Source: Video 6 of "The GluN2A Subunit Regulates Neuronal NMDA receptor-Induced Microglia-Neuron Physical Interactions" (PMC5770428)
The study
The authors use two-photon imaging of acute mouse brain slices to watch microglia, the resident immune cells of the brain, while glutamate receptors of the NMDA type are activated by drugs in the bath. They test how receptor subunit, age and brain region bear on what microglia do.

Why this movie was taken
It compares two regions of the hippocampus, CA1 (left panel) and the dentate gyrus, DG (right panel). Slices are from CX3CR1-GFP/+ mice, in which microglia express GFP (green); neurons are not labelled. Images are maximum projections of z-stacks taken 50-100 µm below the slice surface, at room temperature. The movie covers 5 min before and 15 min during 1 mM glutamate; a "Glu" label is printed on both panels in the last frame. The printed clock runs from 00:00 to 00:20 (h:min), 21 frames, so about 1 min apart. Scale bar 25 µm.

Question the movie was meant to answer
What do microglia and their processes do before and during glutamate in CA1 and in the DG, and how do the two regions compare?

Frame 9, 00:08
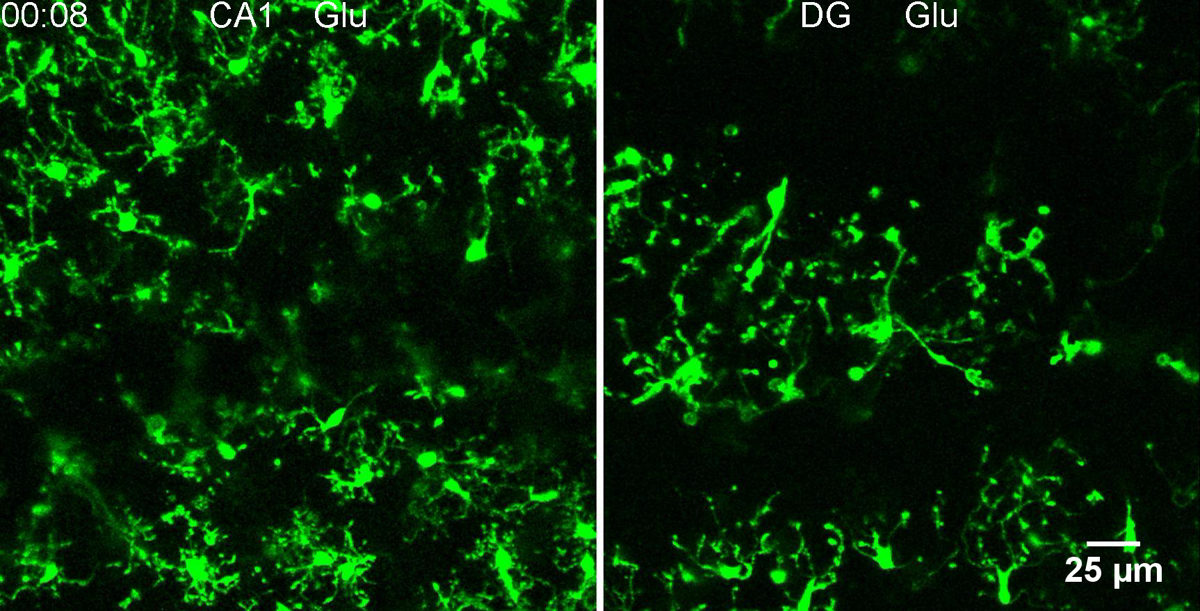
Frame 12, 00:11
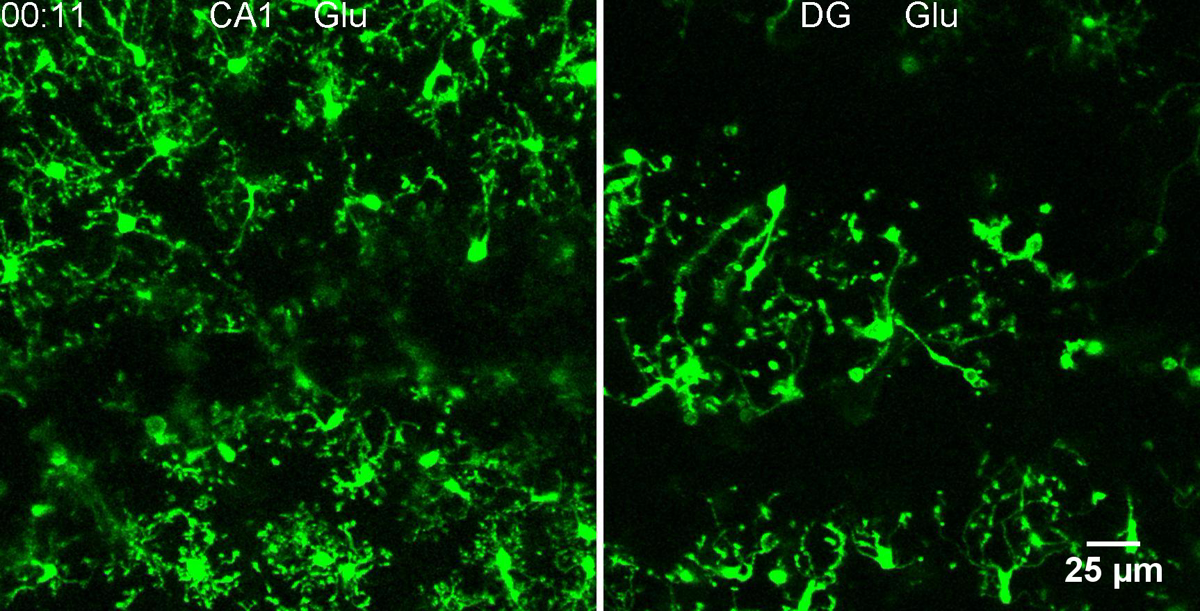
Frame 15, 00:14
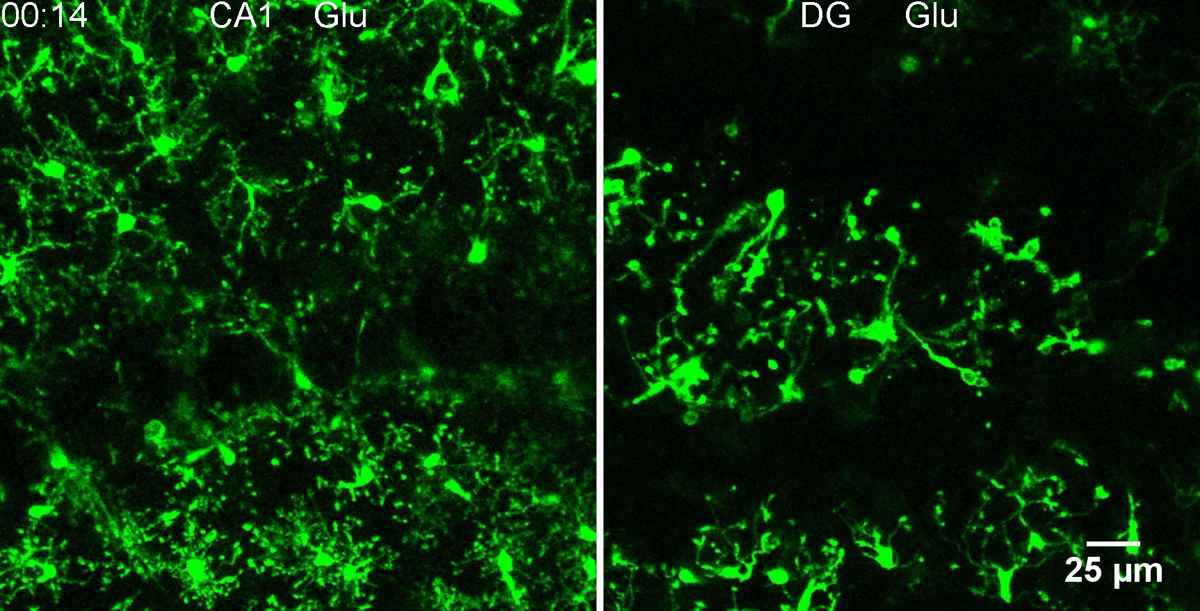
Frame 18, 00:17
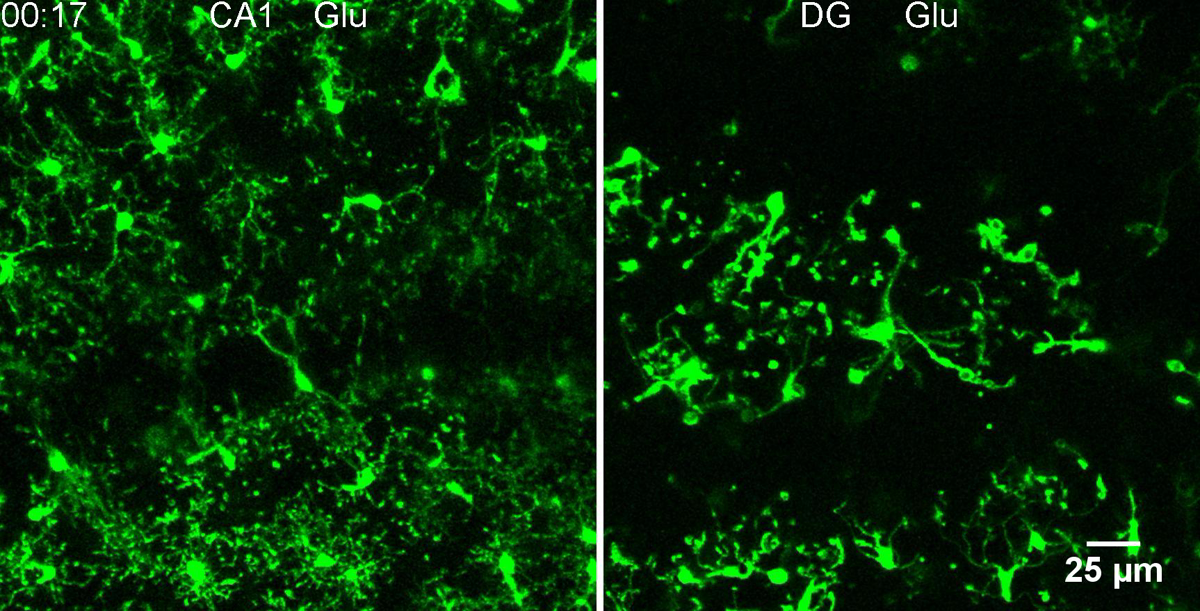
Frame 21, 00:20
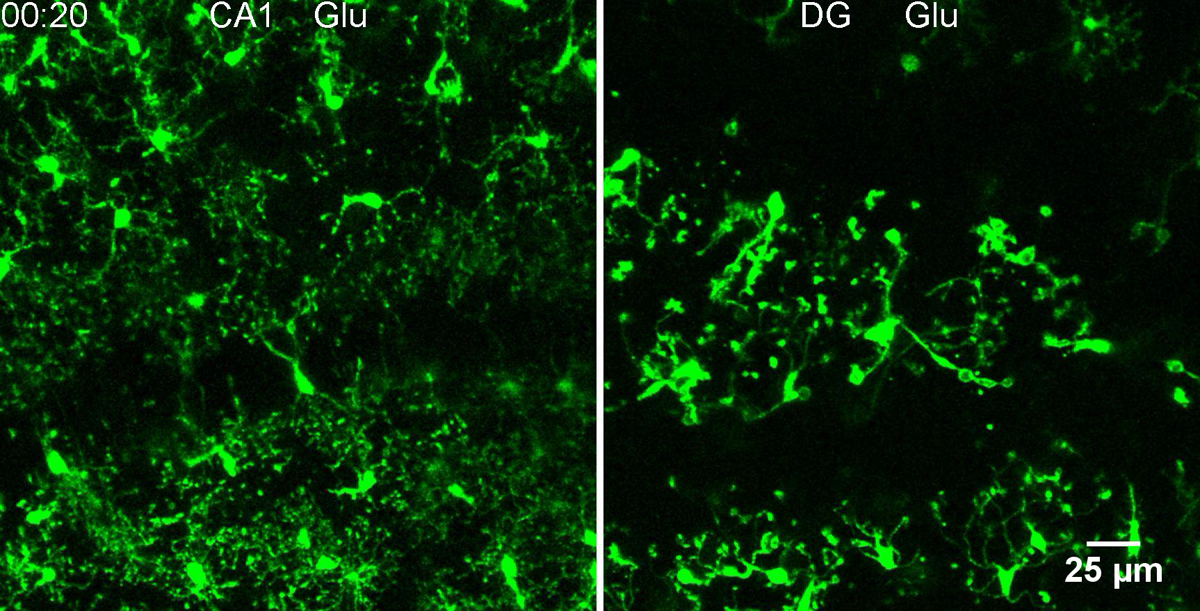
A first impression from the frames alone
CA1 arbors change from connected branches to a speckle of separate puncta, so some of the 'outgrowth' could be beading or redistribution of existing processes. Seen: puncta multiply while parent branches become harder to trace. Above the layer, GFP-bright area falls below its starting level by 00:20 although more tips are counted. Inference: cells could be moving membrane and cytoplasm from trunks into many thin terminal processes, or shafts could be beading under glutamate-induced stress, with dim links below detection. These predict different biology from net growth. Depth loss is a third explanation.

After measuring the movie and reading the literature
Microglia speckle is probably growing process tips
When CA1 is flooded with glutamate, microglia appear to break into a green speckle; the specks are probably the bulb-shaped ends of newly extended thin processes, as at a laser wound, but the images cannot show that each speck is joined to a branch, and part of the loss of thick branches may come from the tissue moving and changing depth.

The speckle is real in the one CA1 field of this movie. Above the pyramidal layer puncta rise from 592 to 773 and separate pieces from 128 to 242, while glutamate DG gains 8%. The fall in bright area is narrower than stated: above the layer, area over a high threshold drops 27%, over a low one 2.5%, and total GFP is flat. Below the layer both area and GFP rise.

Whether every speck is joined to a growing branch cannot be tested in these projections. Indirect evidence leans to process tips. Puncta rise in all five other CA1 panels given drug without GluN2A block, in four movies, and not under NVP. They become less stationary in frames 9-13, before tissue drift is large. In the drug-free laser movie similar bulbs gather at the wound and fine shafts show again later, although the puncta count there does not change. In the one-month slice puncta rise 31% without more uneven shafts.

Several measurements do not fit neatly. The share of puncta outside the old arbor is as high in P7 (24%) as above the CA1 layer, and reaches 16% in both DG panels; only correction for their larger empty area, made afterwards, separates them. P7 and NMDA DG gain 24% and 17% more puncta. Most specks lie in or beside old territory, persistence from one minute to the next hardly changes, and shafts in glutamate and NMDA CA1 become dimmer and less even, with gaps reaching 17% of shaft length under NMDA. Beading is therefore unlikely as the main cause, but not excluded.

Part of the loss of trunks may be geometric. CA1 somata spread by about 3% across the layer in two of four drug-treated CA1 panels and by 1.4-1.9% along it in all four. The glutamate DG estimate is too imprecise to compare. Swelling and a shift in depth are inferences. CA1 also jumps at frame 6, like a refocus.

Redistribution from trunks to thin processes fits two of three regions measured, but saturated projections cannot conserve GFP.

The nearest known work is the source itself: Fig. 2 shows bulb-tipped processes, Fig. 4c a stratum oriens index falling to about 0.8 under NMDA, and Fig. 5 this experiment in the layer only. What is left is a caution: above the layer, tip number and suprathreshold area diverge, so neither alone measures growth. Membrane label and deeper, faster stacks would decide.

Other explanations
(a) Tissue movement and depth shift removing trunks: about 55% likely to explain a large part of trunk dimming; depth is untested (no z data). For: somata spread across the layer by 2.9% (CI 2.4-3.4) in main CA1 and 3.4% (2.5-4.3) in NMDA CA1; a new soma comes into focus near frame 12. Against or weak: across-layer spread is found in 2 of 4 CA1 drug panels measured (1-month 0.6%, CI -2.8 to 2.3; ifenprodil 0.4% from 8 of 27 somata). Along the layer all four give 1.4-1.9%. Glutamate DG is uninformative (7 somata, CI ±10%), NMDA DG is near zero (14 somata), NVP -0.2/-0.6% (no CI). Only 21/64 and 27/66 CA1 somata were followed. Swelling is an inference.
(b) Redistribution of cytoplasm from trunks to thin processes: about 40% likely in part, compatible with outgrowth. For: flat GFP, less bright area, more puncta in 2 of 3 regions. Against: GFP +17% below the layer; projection with saturated somata does not conserve GFP; focus step at frame 6.
(c) Beading of existing shafts: about 15% as main cause; not excluded within the old arbor. For: rising CV and gaps in main and NMDA CA1, dimmer shafts, most puncta near old shafts. Against: 1-month slice has no CV rise; puncta move in frames 9-13; the drug-free wound movie shows similar shaft loss (53% unbroken at frame 26, CV 0.26), so shaft loss does not need glutamate toxicity; but wounding is itself injury. NMDA DG shafts also fall to 67% unbroken, so the measure has a falling baseline.
(d) Bleaching or display scaling: unlikely; DG mean rises 25.7→28.5 and CA1 median rises.

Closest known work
PMC5770428 (source, opened): nearest paper opened. Same phenomenon, bulbous tips, and falling stratum oriens index under NMDA. Left over: the divergence of tip number from bright area above the layer with glutamate, and the in-plane soma spread; both are measurement cautions, not new biology.
Not opened, abstract openings only: PMC5237828 (microglial process convergence reconstituted by glutamate in slices; focal); PMC5783715 (separates surveillance from targeted process outgrowth); PMC4916329 (microglia-neuron contact in excitotoxic hyperactivity). None tests beading in what was read. The two discovery papers cited by the source did not come up, so novelty beyond the source is not established.

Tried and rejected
Global registration hid opposite drifts above and below the layer. Uncorrected shaft integrity (97→43%) overstated fragmentation; local tracking gave 63%. Old-mask retention within 4 px (92-98%) is not proof of intact shafts, as shifted templates are 68% covered. Four-minute persistence for frames 17→21 was dropped because drift nearly equals its 3 px limit, and for the last pair because the interval is shorter. First block-tracking script failed. Not run: bottleneck-path test for dim links (dense fields percolate), motion-corrected occupancy, persistence in NMDA DG and the 1-month slice. Not possible here: membrane label, fast z-stacks, per-cell GFP. In the 4-min NMDA movie puncta remain raised at 20 min (596 against 429), so no reversal is seen. I had no calls left to run further tests or open more papers after the check.

